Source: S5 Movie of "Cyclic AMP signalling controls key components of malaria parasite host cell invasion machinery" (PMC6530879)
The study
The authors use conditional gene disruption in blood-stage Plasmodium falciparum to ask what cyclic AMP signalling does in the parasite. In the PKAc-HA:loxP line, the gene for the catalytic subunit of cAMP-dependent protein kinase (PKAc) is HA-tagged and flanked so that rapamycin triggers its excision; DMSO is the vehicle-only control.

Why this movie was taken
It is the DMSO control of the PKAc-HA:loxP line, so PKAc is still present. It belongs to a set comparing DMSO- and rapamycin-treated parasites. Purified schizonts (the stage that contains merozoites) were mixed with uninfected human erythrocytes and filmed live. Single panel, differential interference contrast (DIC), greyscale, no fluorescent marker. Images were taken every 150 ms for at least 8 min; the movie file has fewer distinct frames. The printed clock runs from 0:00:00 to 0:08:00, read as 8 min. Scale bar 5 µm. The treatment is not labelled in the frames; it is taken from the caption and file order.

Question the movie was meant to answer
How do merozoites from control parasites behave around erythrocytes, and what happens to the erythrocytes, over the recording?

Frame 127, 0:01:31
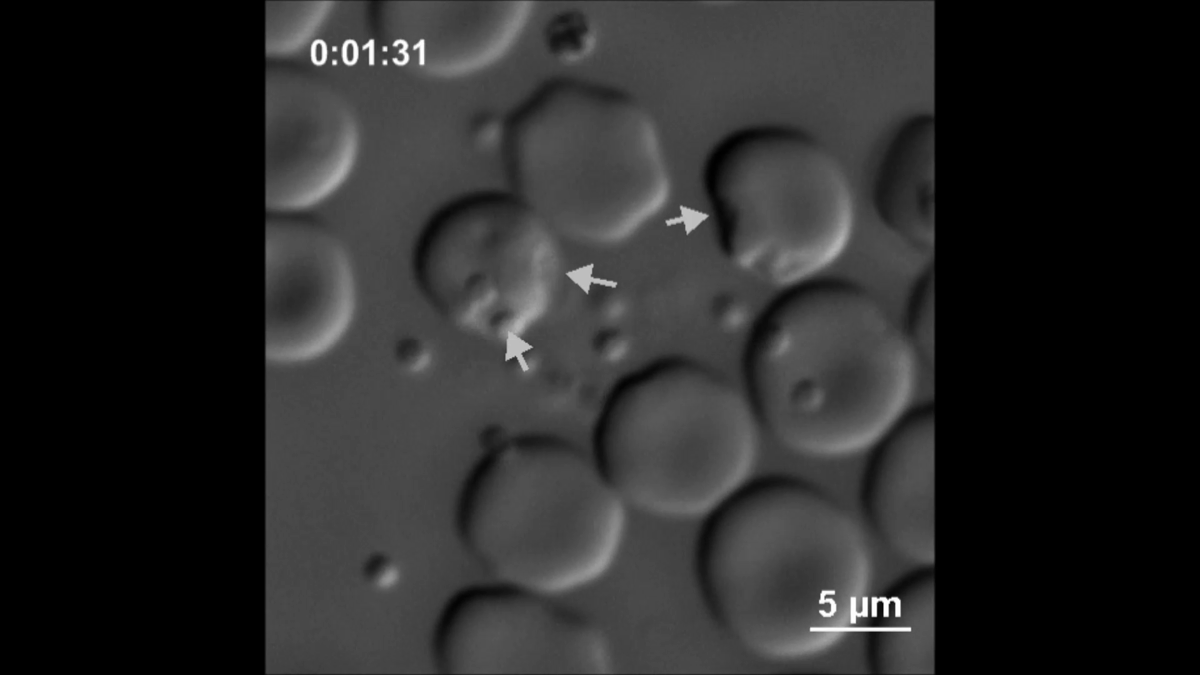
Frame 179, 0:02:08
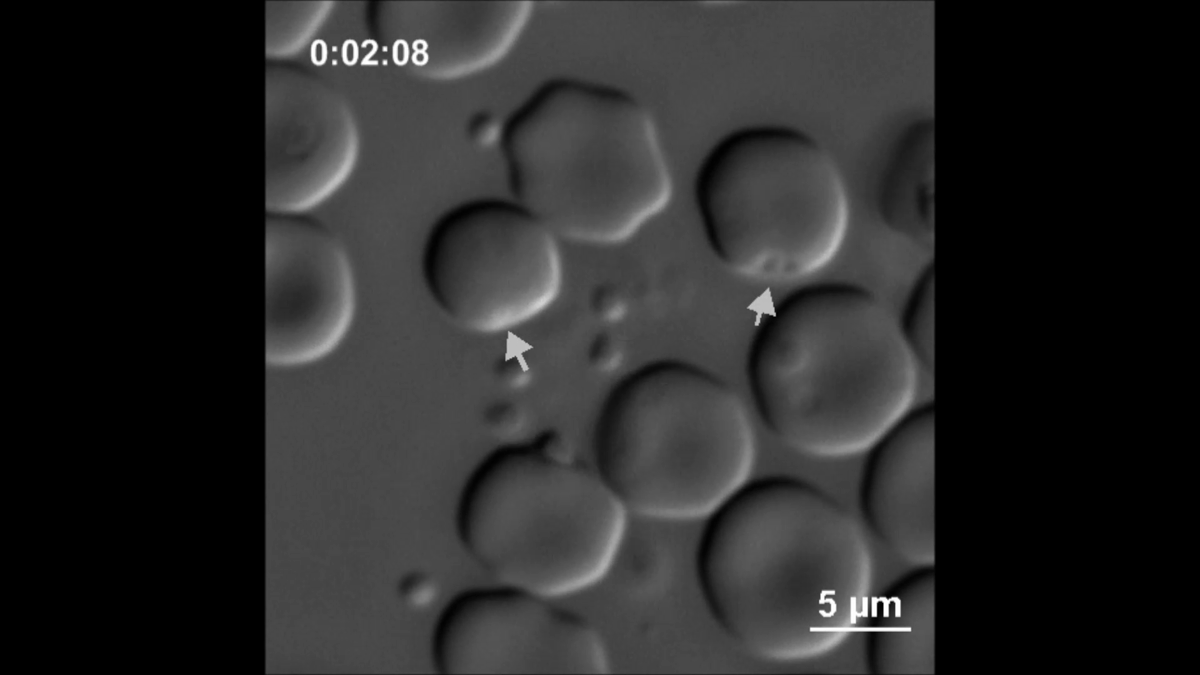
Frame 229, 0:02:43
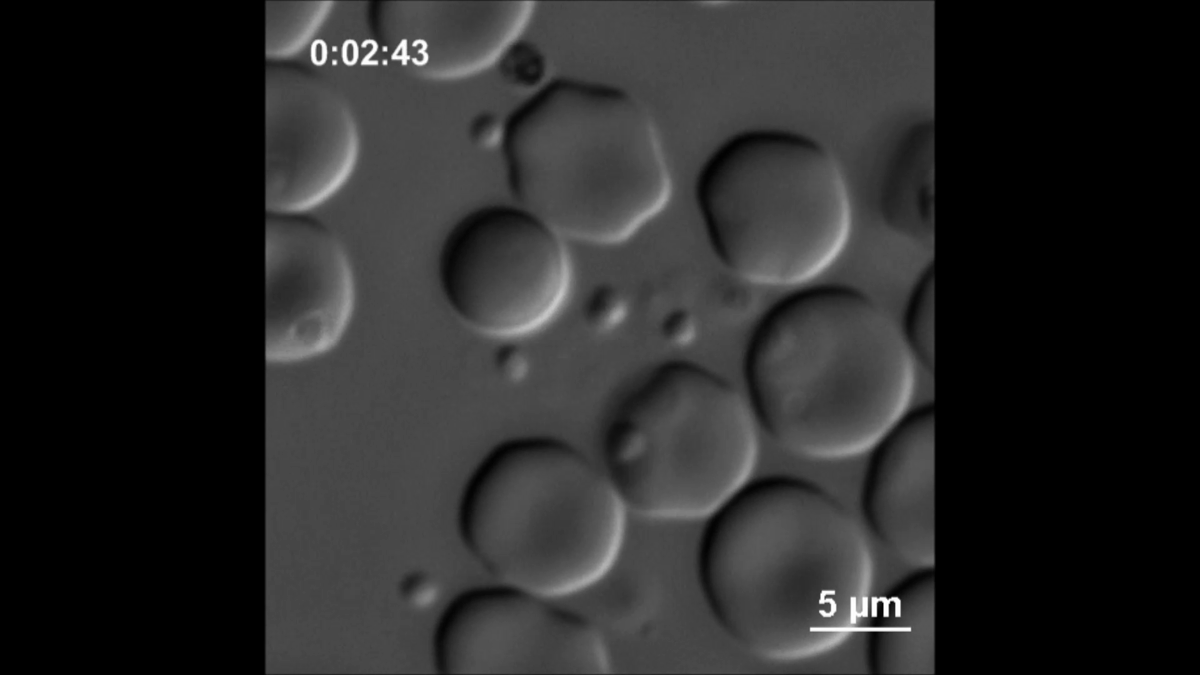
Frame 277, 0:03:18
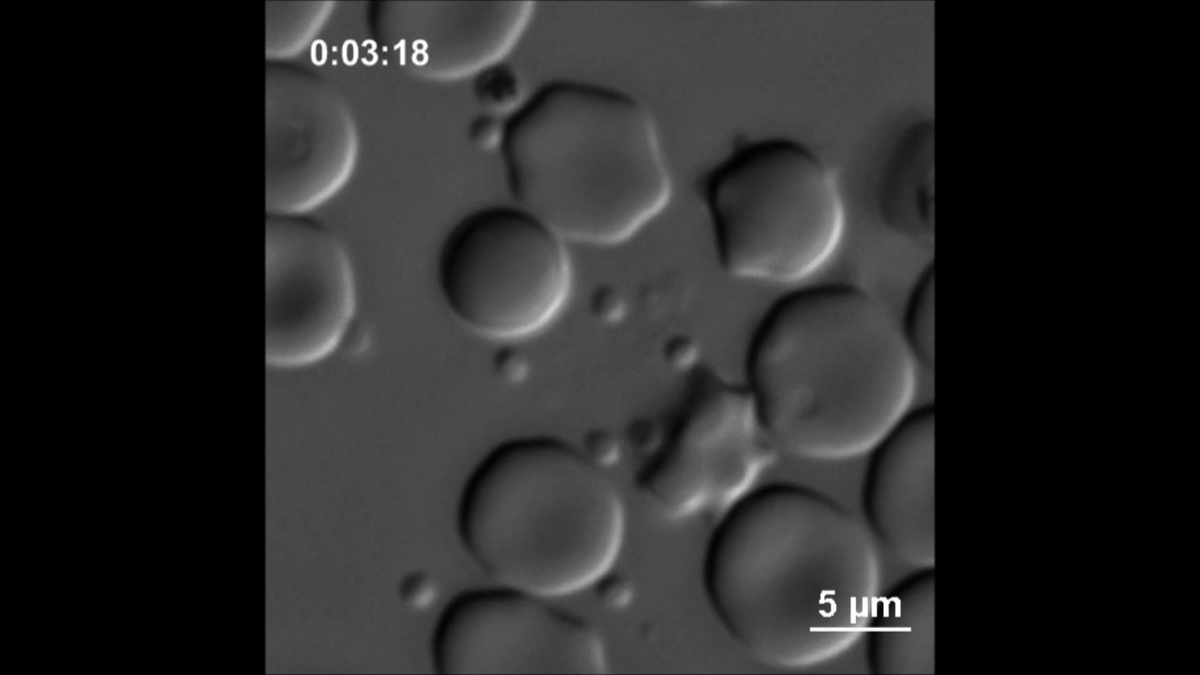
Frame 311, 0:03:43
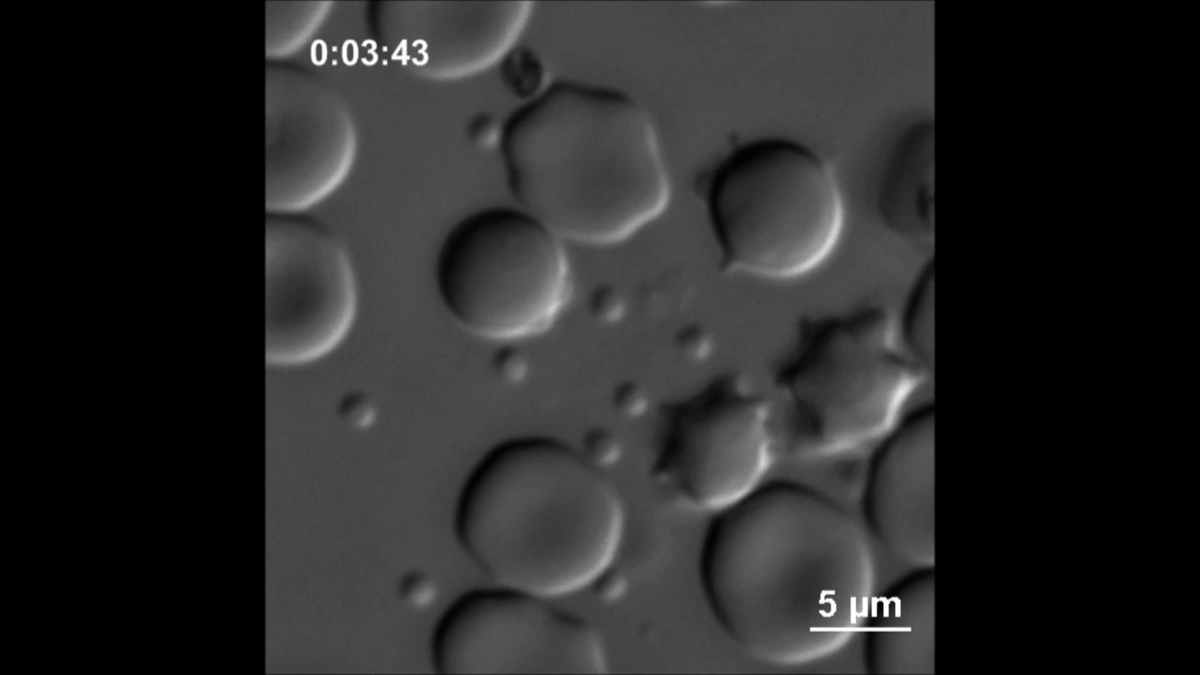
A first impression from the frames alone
The host with the most probable entries becomes a smooth sphere, while three other hosts become spiky. Seen: this erythrocyte carries three arrowed parasites, mottles for only a few seconds near 1:31, then contracts to a smooth, evenly shaded sphere by about 2:29 and never forms a crown of spicules. The other three hosts pass through clear echinocyte shapes. Established: erythrocytes often crenate after invasion, and a sphere results when the surface-to-volume ratio falls. Inference: three vacuoles could remove enough membrane that no excess area is left to fold into spicules, so multiplicity of entry might choose between sphering and crenation. The alternative is a host-specific difference in starting area or volume. The weak point is that the other hosts may also hold more than one parasite.

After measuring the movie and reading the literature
One invaded red cell rounds without spiking
One of four red blood cells targeted by malaria parasites in this film shrank to an almost smooth ball without first becoming clearly spiky, but how many parasites entered each cell could not be counted, so the cause is untested.

What could not be tested comes first. The proposed cause needs parasites counted inside each host, and membrane area, volume and sealing measured in three dimensions. One plane of DIC gives none of these, so no cause is shown.

What is seen: 1 of 4 targeted hosts contracts to a nearly smooth ball without visible crenation. Its outline falls from 53-54 to 32-33 µm² by about 2:29, while a neighbour not seen to be invaded stays at 51-52.5. No crown of spicules appears in any frame viewed. The central and lower hosts crenate fully. The contrast is graded: host 2 forms a few spikes and then rounds with stubs, and host 1 itself raises two or three short projections around 3:30-4:08 and another late on.

The idea that three vacuoles used up the spare membrane is not supported. Arrows favour host 1, but host 2 may hold as many parasites. In S3 a host without an entry arrow in the frames viewed crenates fully and then becomes a smooth sphere, contracting about 40%, so the two shapes can be stages of one series. In S6, without entry, 2 of 2 measured cells contract about 39%, so contraction needs no vacuole.

Some results cut the other way. Neither S6 cell lost all its stubs, so entry may matter for smoothing. Unseen entries in the S3 host cannot be ruled out. The geometric estimate falls short of a sphere for three assumed vacuoles but not for five. Swelling is not shown either: host 1's small late rise in area also occurs in the spiky central host, and the S3 host smooths at nearly constant area. Host 1's starting area was ordinary, which gives no support to a starting-size difference.

My reading, an inference at about 55%, is that host 1 is one end of the known series of shapes after merozoite contact, reached by chance of starting shape or by water entry. Across 8 hosts followed in three movies, 2 end smooth and only 1 skips visible crenation.

The source paper reports that cells shrink and become spiky and plots echinocytosis per rupture in Fig 5A, not smooth rounding. The nearest paper opened, PMC7723409, describes targeted cells that stay rounded and then lyse in SUB2 and AMA1 mutants; PMC8206130 measured membrane loss after one and two entries. What is left as new is a single control-parasite host that rounded without visible spiking: low interest until entries are counted in many cells.

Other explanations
1. Entry number drives it: several vacuoles remove spare membrane (first reader), or several leaky sites add up. About 15%. For: stepwise surface loss with one and two entries is published (PMC8206130); host 1 has most arrows (3); no non-invaded S6 cell became smooth. Against: n = 1; host 2 may hold as many; host 1 later makes small projections, so some spare membrane remained; its outline stays larger than the spiky central cell (33-35 v 26-28 µm²), although hosts differ in size and spicules are excluded. Geometry: with ASSUMED 6-9 µm² per vacuole, three entries take a textbook 135 µm², 94 µm³ cell to reduced volume 0.79-0.89, short of 1; five entries at 6-9 µm² would reach or pass it (0.93-1.17), so this is weak evidence and not an exclusion.
2. Spicules on the hidden top or bottom face, or shorter than DIC can resolve: about 10%. One focal plane; even shading argues against it.
3. Display or focus artefact: under 3%. The neighbour's area is stable.
4. Other or unresolved cause: the remainder, about 17-20%.
Absolute volume does not decide: host 1 would be about 113-144 µm³ if round in depth, but depth is unseen, edge blur dominates, and host 2 gives an even larger value (132-166) while spiky.

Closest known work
Nearest: PMC7723409 (opened, passages), SUB2- and AMA1-deficient parasites. Same: targeted erythrocytes become rounded after deformation and echinocytosis and stay so, with or without entry. Differs: mutants; rounding follows echinocytosis and ends in lysis, attributed to a sealing defect; entry number not examined in what I read. LEFT AS NEW: one control-parasite host rounding without visible prior crenation.
PMC8206130 (opened), light-sheet: surface area falls stepwise and reduced volume rises with one or two entries; echinocytosis also occurs when entry is blocked. In the passages read it does not say that more entries replace crenation by sphering.
PMC4344246 (opened, passages): delayed recovery from echinocytosis, suspected resealing defect; nothing on multiplicity or smooth spheres in the passages found.
PMC13090196 (opened, passages): models invasion of spherocytes, not sphering after entry.

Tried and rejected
Edge tracker 1 locked onto inner edges near arrows (host 1, frames 67-121) and onto a neighbour (lower host); the masked version still looked low at 67-121, so these values are not used. Contour circularity failed as a spiculation score: about 0.9-0.98 even for plainly spiky cells, so spikiness is judged by eye, not measured. Counting entries in S3 left host failed: contacts and dents are clear, entry is not. Volume from diameter is indicative only and did not favour any rival. S4 cells were not measured.

